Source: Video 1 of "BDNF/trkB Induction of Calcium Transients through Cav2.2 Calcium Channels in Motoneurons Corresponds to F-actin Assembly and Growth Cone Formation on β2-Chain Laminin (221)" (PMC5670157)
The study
The authors culture primary spinal motoneurons from embryonic day 13 mice on laminin-221/211, a matrix containing the synapse-specific β2-chain laminin, and test what the neurotrophic factor BDNF and its receptor trkB do in axonal growth cones.

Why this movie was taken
It belongs to a pair (Movies S1, S2) filming the same growth cone before and after a BDNF pulse (10 ng/ml). From the file order this is probably the recording before the pulse, but the file carries no label, so this is unsure. Cells carry lentiviral GFP-tagged actin (shown in grey), which incorporates into actin-containing structures. They grew 4 days with BDNF and CNTF, then 16 h with CNTF only. Single-panel widefield fluorescence, 60x objective, 37°C; one frame every 15 s for 20 min (81 frames). The printed clock runs 00:00 to 00:20, apparently hours:minutes. No scale bar is visible in the two frames seen.

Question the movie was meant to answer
How does actin-GFP in the axonal growth cone move and change shape over 20 min, for comparison between the two conditions?

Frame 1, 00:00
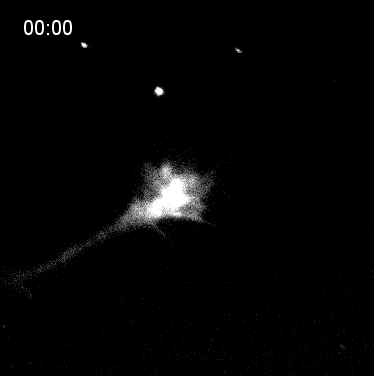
A spinal motoneuron is ending its axon here in a growth cone, the motile tip that in the embryo must find muscle and become a presynaptic terminal. In growth cones generally, actin polymerises at the membrane into a lamellipodial mesh and bundled filopodia, while myosin pulls the network rearward. Adhesion to laminin through integrins resists that flow, so the balance of assembly, retraction and grip decides whether the edge advances. BDNF acting on trkB can shift this balance, and this cell has had 16 h without BDNF, so the recording probably captures its baseline before the pulse.

The growth cone is spread rather than collapsed: a broad, faint actin-GFP veil surrounds an intense core that continues into the neck of the axon. Because actin-GFP labels both monomer and filament and widefield sums thickness, that saturated core may partly reflect a thick centre rather than dense filaments. Two fine filopodia leave one flank, and the margin near them is smooth and concave, as an edge held under tension between adhesions would be. The opposite margin is ragged and diffuse, probably thin lamella. The axon shaft carries little signal but bears a short side filopodium further back. Whether any edge is advancing cannot be judged yet.

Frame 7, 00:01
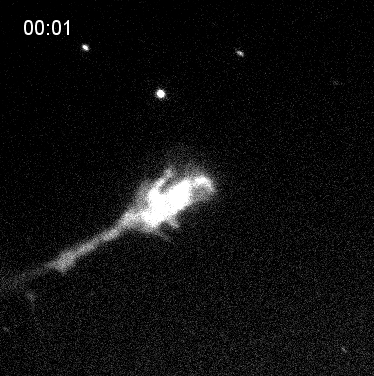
The growth cone is remodelling its actin without advancing: within 90 s the broad veil has narrowed into a form elongated along the axon, yet the tip reaches about as far as before. Thick actin-GFP-rich ribs form, merge and separate again within tens of seconds, leaving a hooked rib at the distal edge and another on the ragged flank. This is probably lamella ruffling or folding as polymerisation and myosin-driven contraction compete, with weak net grip on laminin; folding alone would also brighten the core.

The concave margin breaks up, re-forms and breaks up again into short spikes, so any adhesions anchoring it are short-lived. A filopodium on that flank extends and then shortens.

A small actin-rich swelling has appeared on the shaft late in the interval. It could be a local lamellipodial patch or an actin wave like those known in other neurons; its movement will tell. The whole image has brightened, background included, so the brighter shaft does not by itself show actin gain.

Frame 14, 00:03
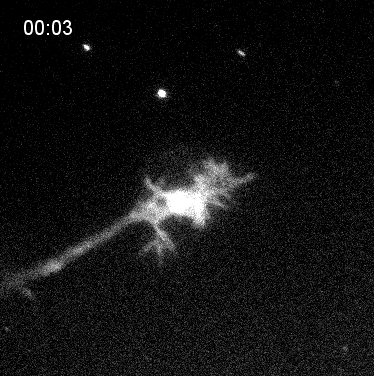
The growth cone switches from folding to outward protrusion. It first compacts around its core, then within about 30 s a straight, actin-GFP-rich rib shoots forward along the axon's axis while a blunt lobe pushes out of one flank. The rib opens into a ragged fan with a leading filopodium, so the tip now reaches beyond its earlier limit. Actin assembly is probably outpacing retraction there, though the core has moved forward only slightly and the advance is not yet consolidated.

The side lobe tapers, thins to a stalk and splays into fine fingers. This probably reflects lamella withdrawing between bundled filaments, with the distal end perhaps gripping laminin; it is not yet a stable branch.

A small actin-poor hole opens in the core and persists, now near the neck. It could be a vacuole, perhaps from ruffle closure, or a gap in the mesh.

The shaft swelling changes shape without travelling steadily tipward, which favours a local patch over an actin wave.

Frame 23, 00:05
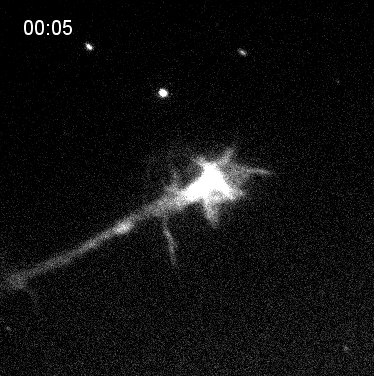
The growth cone now follows its protrusion with its body. The actin-GFP-rich core moves forward into ground the fan had explored, while the broad region behind it narrows into axon-like neck. In growth cones generally, protrusion is followed by microtubule and organelle entry, then by contraction of the neck; only the actin side is visible here. The fan first gathers into thick ribs, then the core condenses into a bar along the axon's axis before radiating as a star. A thin veil stays ahead throughout, and a filopodium now reaches beyond the earlier tip, so assembly at the front continues.

The body does not clear all its old ground: a very faint sheet remains beside the new neck, on the flank that was ragged at the start. It is probably actin-poor lamella or membrane still attached to laminin.

The splayed side process thickened and largely withdrew within a minute, so any grip was brief. Fresh lobes followed, and a slender filopodium now leaves the neck. The earlier hole has not persisted, which favours a transient gap or vacuole.

A bright shaft swelling now flares much nearer the growth cone, where a weaker one had shown about 45 s earlier, while an older swelling further back barely moved before fading. Separate local patches fit this better than one actin wave travelling tipward.

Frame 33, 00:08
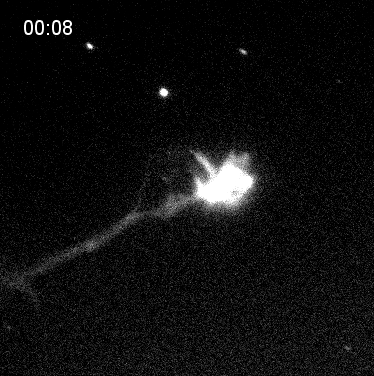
The growth cone gathers its gain into a compact body instead of extending further. The leading filopodium and side process withdraw, while the actin-GFP-rich core shifts slightly forward, its rear edge leaving more narrow neck behind. About a minute in, the core swings into a bar across the axon, horned at both ends with a concave rear and a thin veil ahead, as if contraction pulled the rear margin taut between two holding points. One horn then grows into a thick side process that is gone 15 s after its fullest extent, so exploration continues sideways. The final broad, saturated mass is probably folded or ruffled lamella piled over the core.

The neck's filopodium also retracts. The shaft now bends where a very faint strand leaves it. The strand borders the faint sheet the growth cone left beside its neck, so it may be that sheet's rear edge or a retraction fibre, perhaps still holding laminin and pulling sideways.

The bright shaft swelling fades within about 15 s. A round, intense spot then flares in the neck and dims within some 15–30 s, without a visible path between them. This again favours brief local actin patches or ruffles over a travelling wave.

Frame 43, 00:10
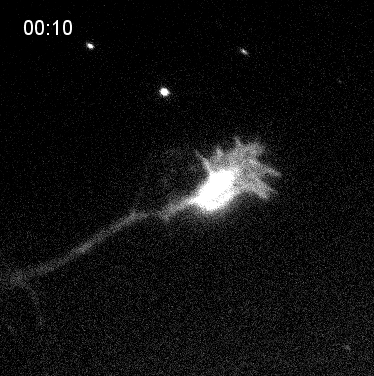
The growth cone opens its compacted mass back into thin lamella, which supports the idea that much of that mass was folded or ruffled. It first tightens into a spindle with a leading filopodium, then bends into a two-horned crescent. The core next lunges forward for about half a minute and slips back, while over the next minute a veil spreads ahead and sideways and the saturated actin-GFP core shrinks.

A large side lobe grows out, then vanishes within about 15–30 s as the core enlarges again, so its actin was probably drawn back by contraction. The front survives as a fan of ribs and short spikes reaching beyond its 00:08 edge, although the core ends slightly rearward of where it was then: protrusion without bodily advance.

One flank process keeps its tip nearly in place throughout, with a veil once stretched from it. This suggests a longer-lived grip on laminin than the brief holds seen earlier.

A spot flares in the neck where a filopodium had already emerged and is soon gone. It therefore did not precede that filopodium, and may be actin gathered as it retracts. A shaft swelling flares for about 45 s without travelling, another local patch.

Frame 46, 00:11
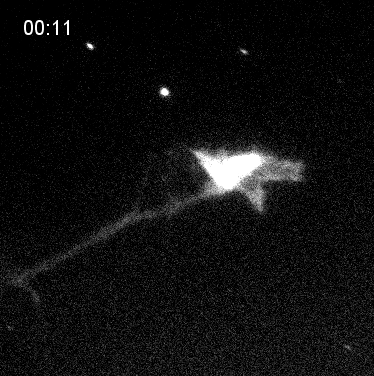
The growth cone now moves its body forward, following the earlier protrusion, and swings its exploration toward the other flank. The actin-GFP-rich core first breaks up into a patchy, ribbed mass as thin lamella opens beside it, then re-forms farther forward within about 15 s, leaving narrow neck where its rear had been. This speed suggests contraction and refolding of existing network, though new assembly may contribute.

The spiky fan on one flank withdraws into a smooth margin. On the opposite flank, a lamella spreads, then resolves into a tapered side process and a blunt lobe that carries the tip beyond its previous reach. Assembly probably continues at that lobe while the lamella between the two retracts.

The long-lived flank process keeps its tip almost fixed as its base thickens into the core, strengthening the case for lasting grip. Its tip sits at the front corner of the faint sheet beside the neck, and the strand from the shaft's bend borders the same sheet behind. The strand is therefore more likely the edge of a thin veil or membrane remnant than a lone retraction fibre.

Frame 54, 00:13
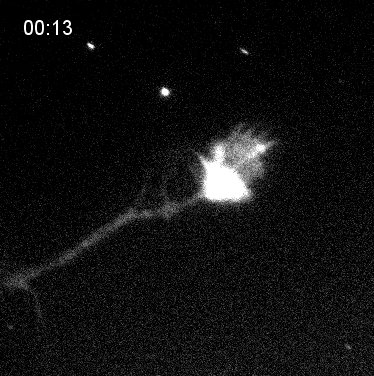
The growth cone gives up its newest forward lobe and swings exploration back to the flank it had just left, and its 00:11 advance is largely undone: the core slips back within about 15 s and stays there. The lobe first sharpens into a tapered process, then within about 30 s is gone while the actin-GFP-rich core briefly lengthens forward from its rear position, as if contraction folded the lobe's network back in. Thin lamella then reopens beside the core, edged by a thick rib, and splays into a stalked lobe and a slender filopodium before becoming a ribbed fan. Assembly evidently restarts there, but the tip now falls short of its earlier reach.

The long-lived flank process thins while its tip moves little, consistent with a grip that outlasts this remodelling.

A small neck swelling stays in place for over a minute, with a second faint strand rising from it. Unlike the earlier flares, it may be a stable actin patch at a filopodium's base. Far back, the shaft's side filopodium lengthens, so protrusion is not confined to the growth cone.

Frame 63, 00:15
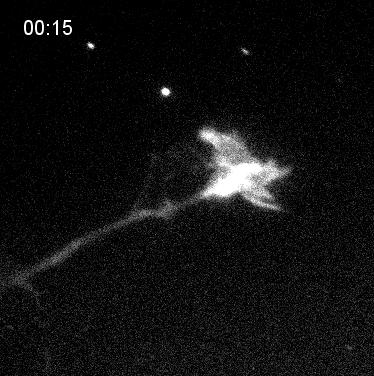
The growth cone swings its exploration across the front, spreading its actin network and gathering it back within tens of seconds. A stalked lobe opens into a thin veil topped by a long spike while the actin-GFP-rich core shrinks. At its widest the core is a small star, with a bright rib lying out in the lamella. About 15 s later the core is large again and the spike shorter, which fits contraction and refolding better than bulk turnover of the network.

The core then stretches forward along the axon's axis, and pointed ribs push out ahead and to the flank opposite the long spike. The front only regains its 00:13 reach along the axis, and the rear edge has hardly moved, so this is elongation of the core rather than bodily advance.

The long-lived flank process lengthens, thins and disappears as a separate process within the last 15 s, released or absorbed into the neighbouring lobe. Its grip was therefore longer than the others but not permanent.

The neck swelling stays put and sends a filopodium out on the opposite side, later largely withdrawn, which supports a stable actin patch that seeds filopodia.

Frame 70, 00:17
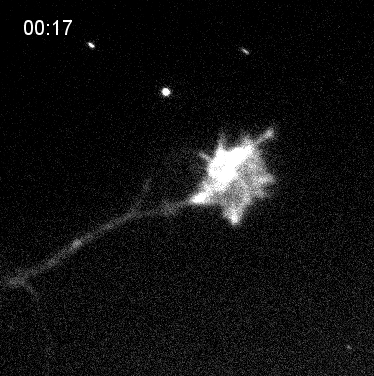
The growth cone gathers in its forward ribs and reopens lamella on the opposite flank, so the 00:15 elongation was not consolidated. Within about 30 s the ribs are gone and the actin-GFP-rich core rounds into an intense ball set forward of its former rear. The ball's diffuse glow suggests material thickening or rising above the focal plane, as expected if retracting lamella folds or ruffles upward.

The core then throws out a thick, straight rib and a blunt lobe on the other flank. Over the next 45 s that lobe opens into a thin lamella, which fills toward the rib while the rib thins to a spike. Assembly probably drives this spread, with unfolding of stored network contributing. The front ends about level with its 00:15 reach, while the actin-rich rear extends back into the neck: vigorous exploration, no lasting advance.

A flank spike is back at the lost process's old holding point within about 30 s, so that place on the laminin, at the corner of the faint sheet, may be favoured for grip.

The neck swelling dims at the end, so it is less stable than I suggested. The faint strand from the shaft's bend dims in its outer part but the sheet it borders stays in place, so release is not shown.

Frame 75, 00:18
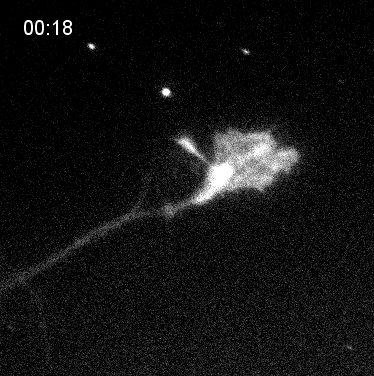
The growth cone withdraws the lamella beside its neck and concentrates protrusion at the front. The rear flank lobe thins to a stalk and is gone within about 30 s, as intense actin-GFP signal spreads back along the neck. It reaches the neck swelling's site, then clears within about 15 s, leaving a compact core. This rearward surge is probably the retracted lobe's network folded against the neck, then drawn forward; brief local assembly could look similar.

Meanwhile, the frontal lamella divides into lobes, one edge briefly thickens into a rib, and the lobes rejoin as a broad sheet reaching farther forward than at 00:17. The core's rear has hardly moved, so the axon gains exploratory area rather than length.

A short flank spike lengthens, then gathers actin-GFP into a club-shaped end on a thin stalk. This suggests local actin assembly or a small folded veil there, but does not prove adhesion. The neck swelling reappears where it had dimmed, suggesting a recurrent actin site.

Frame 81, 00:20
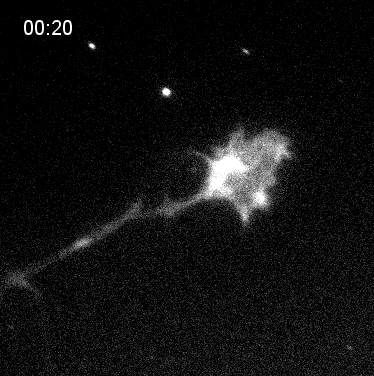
The growth cone ends the recording still exploring rather than settling: its lamella stays broadly spread but swings toward the flank opposite the club-ended spike. The front makes its farthest reach of the recording about half a minute in, then draws back slightly short of its 00:18 position. A bright patch and then lobes form on the newly explored flank within a minute, ending as a spiked margin with an actin-GFP-rich spot, probably local assembly or a ruffle. The core enlarges and the neck behind it clears, consistent with network drawn forward.

The club-ended spike straightens and lengthens, then buckles and withdraws to a short, thin spike, so any grip was brief. The faint strand from the shaft's bend shows along its length until the last 15 s, when only its stub stands out; the sheet beside it is still there, so this may be no more than dimming.

A shaft swelling brightens in place for about a minute, and another flares at the distant side filopodium's base as that filopodium's brighter, near part shortens, though a thin far part remains. Both favour local actin patches over a travelling wave. Whether BDNF changes any of this needs the paired movie.

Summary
A motoneuron growth cone explores by assembling actin into veils and spikes, and gains ground only when its body follows. Myosin-driven contraction is known from other growth cones and was not imaged here.

At 00:00 the growth cone was a broad veil around an actin-GFP-rich core. It folded without advancing until 00:01, then by 00:03 shot out a rib that opened into a fan. By 00:05 the core had entered that ground and the rear had narrowed into neck, leaving a very faint sheet beside it. It compacted at 00:08 and reopened lamella at 00:10. The core jumped forward at about 00:09 and again at 00:11, but slipped back each time. The immobile bright specks drift the same way by only about a tenth of the core's net advance, so the advance is real.

From 00:11 to 00:20 exploration swung between flanks and front, while the core made no lasting further gain; the front reached its farthest point briefly, near 00:19. Lobes usually lasted a minute or less. One flank process held its tip in place for several minutes, and after it vanished at 00:15 a spike soon returned to the same point. The movie ended with broad, spiked lamella at 00:20.

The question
The movie answers its own half clearly, but the comparison not at all. Actin-GFP cycles between a compact, intense core and thin lamella, ribs and filopodia, often within 15–30 s. Compare the spread form at 00:00, star at 00:05, compact crescent with a forward lobe at 00:11, elongated form at 00:15 and reopened lamella at 00:20. Lasting bodily advance falls mainly before about 00:09; shape change continues throughout.

Saturation, widefield thickness and the early overall brightening prevent any reading of actin amount or polymerisation rate; the paired movie brightens the same way at its start, so this is probably instrumental. The paired movie opens with the same axon, its neck and the faint sheet already formed, so this recording is the earlier of the two. That fits a baseline, although the file carries no treatment label. This is one cell; any BDNF effect needs the paired movie measured and replicates.

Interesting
1. Bodily advance stalls after about 00:09 although protrusion stays vigorous. Consolidation, perhaps microtubule entry or adhesion, may limit growth more than actin assembly does. In human cortical neurons, inactivating the microtubule-end protein EB1 stopped growth cone advance although rearward actin flow was unchanged (PMC9917429). The stall is clear, its cause here a guess. Test: image actin with EB3 and paxillin, quantifying core and edge separately.

2. A very faint sheet, edged by the strand from the shaft's bend, stays in one place from about 00:05 to the end, where the growth cone's ragged flank had been, and is still there in the paired movie. It is probably actin-poor lamella or membrane left attached to laminin, and may help set the bend; the long-lived flank process held at its corner. Fairly sure of position and persistence, unsure of identity. Test: membrane dye with integrin labelling, then laser-cut the strand.

3. Actin patches recur on the neck and shaft without travelling. One short stretch of shaft lights up repeatedly, at about 00:05, 00:09, 00:15, 00:17 and 00:20, and the neck patch sent out a filopodium around 00:15. In mouse sensory axons, transient actin patches are precursors of filopodia, and only a fraction yield one (PMC8899016). These may be primed sites of that kind. Recurrence is fairly sure, function is not. Test: faster confocal imaging with a volume marker, plus Arp2/3 inhibition.

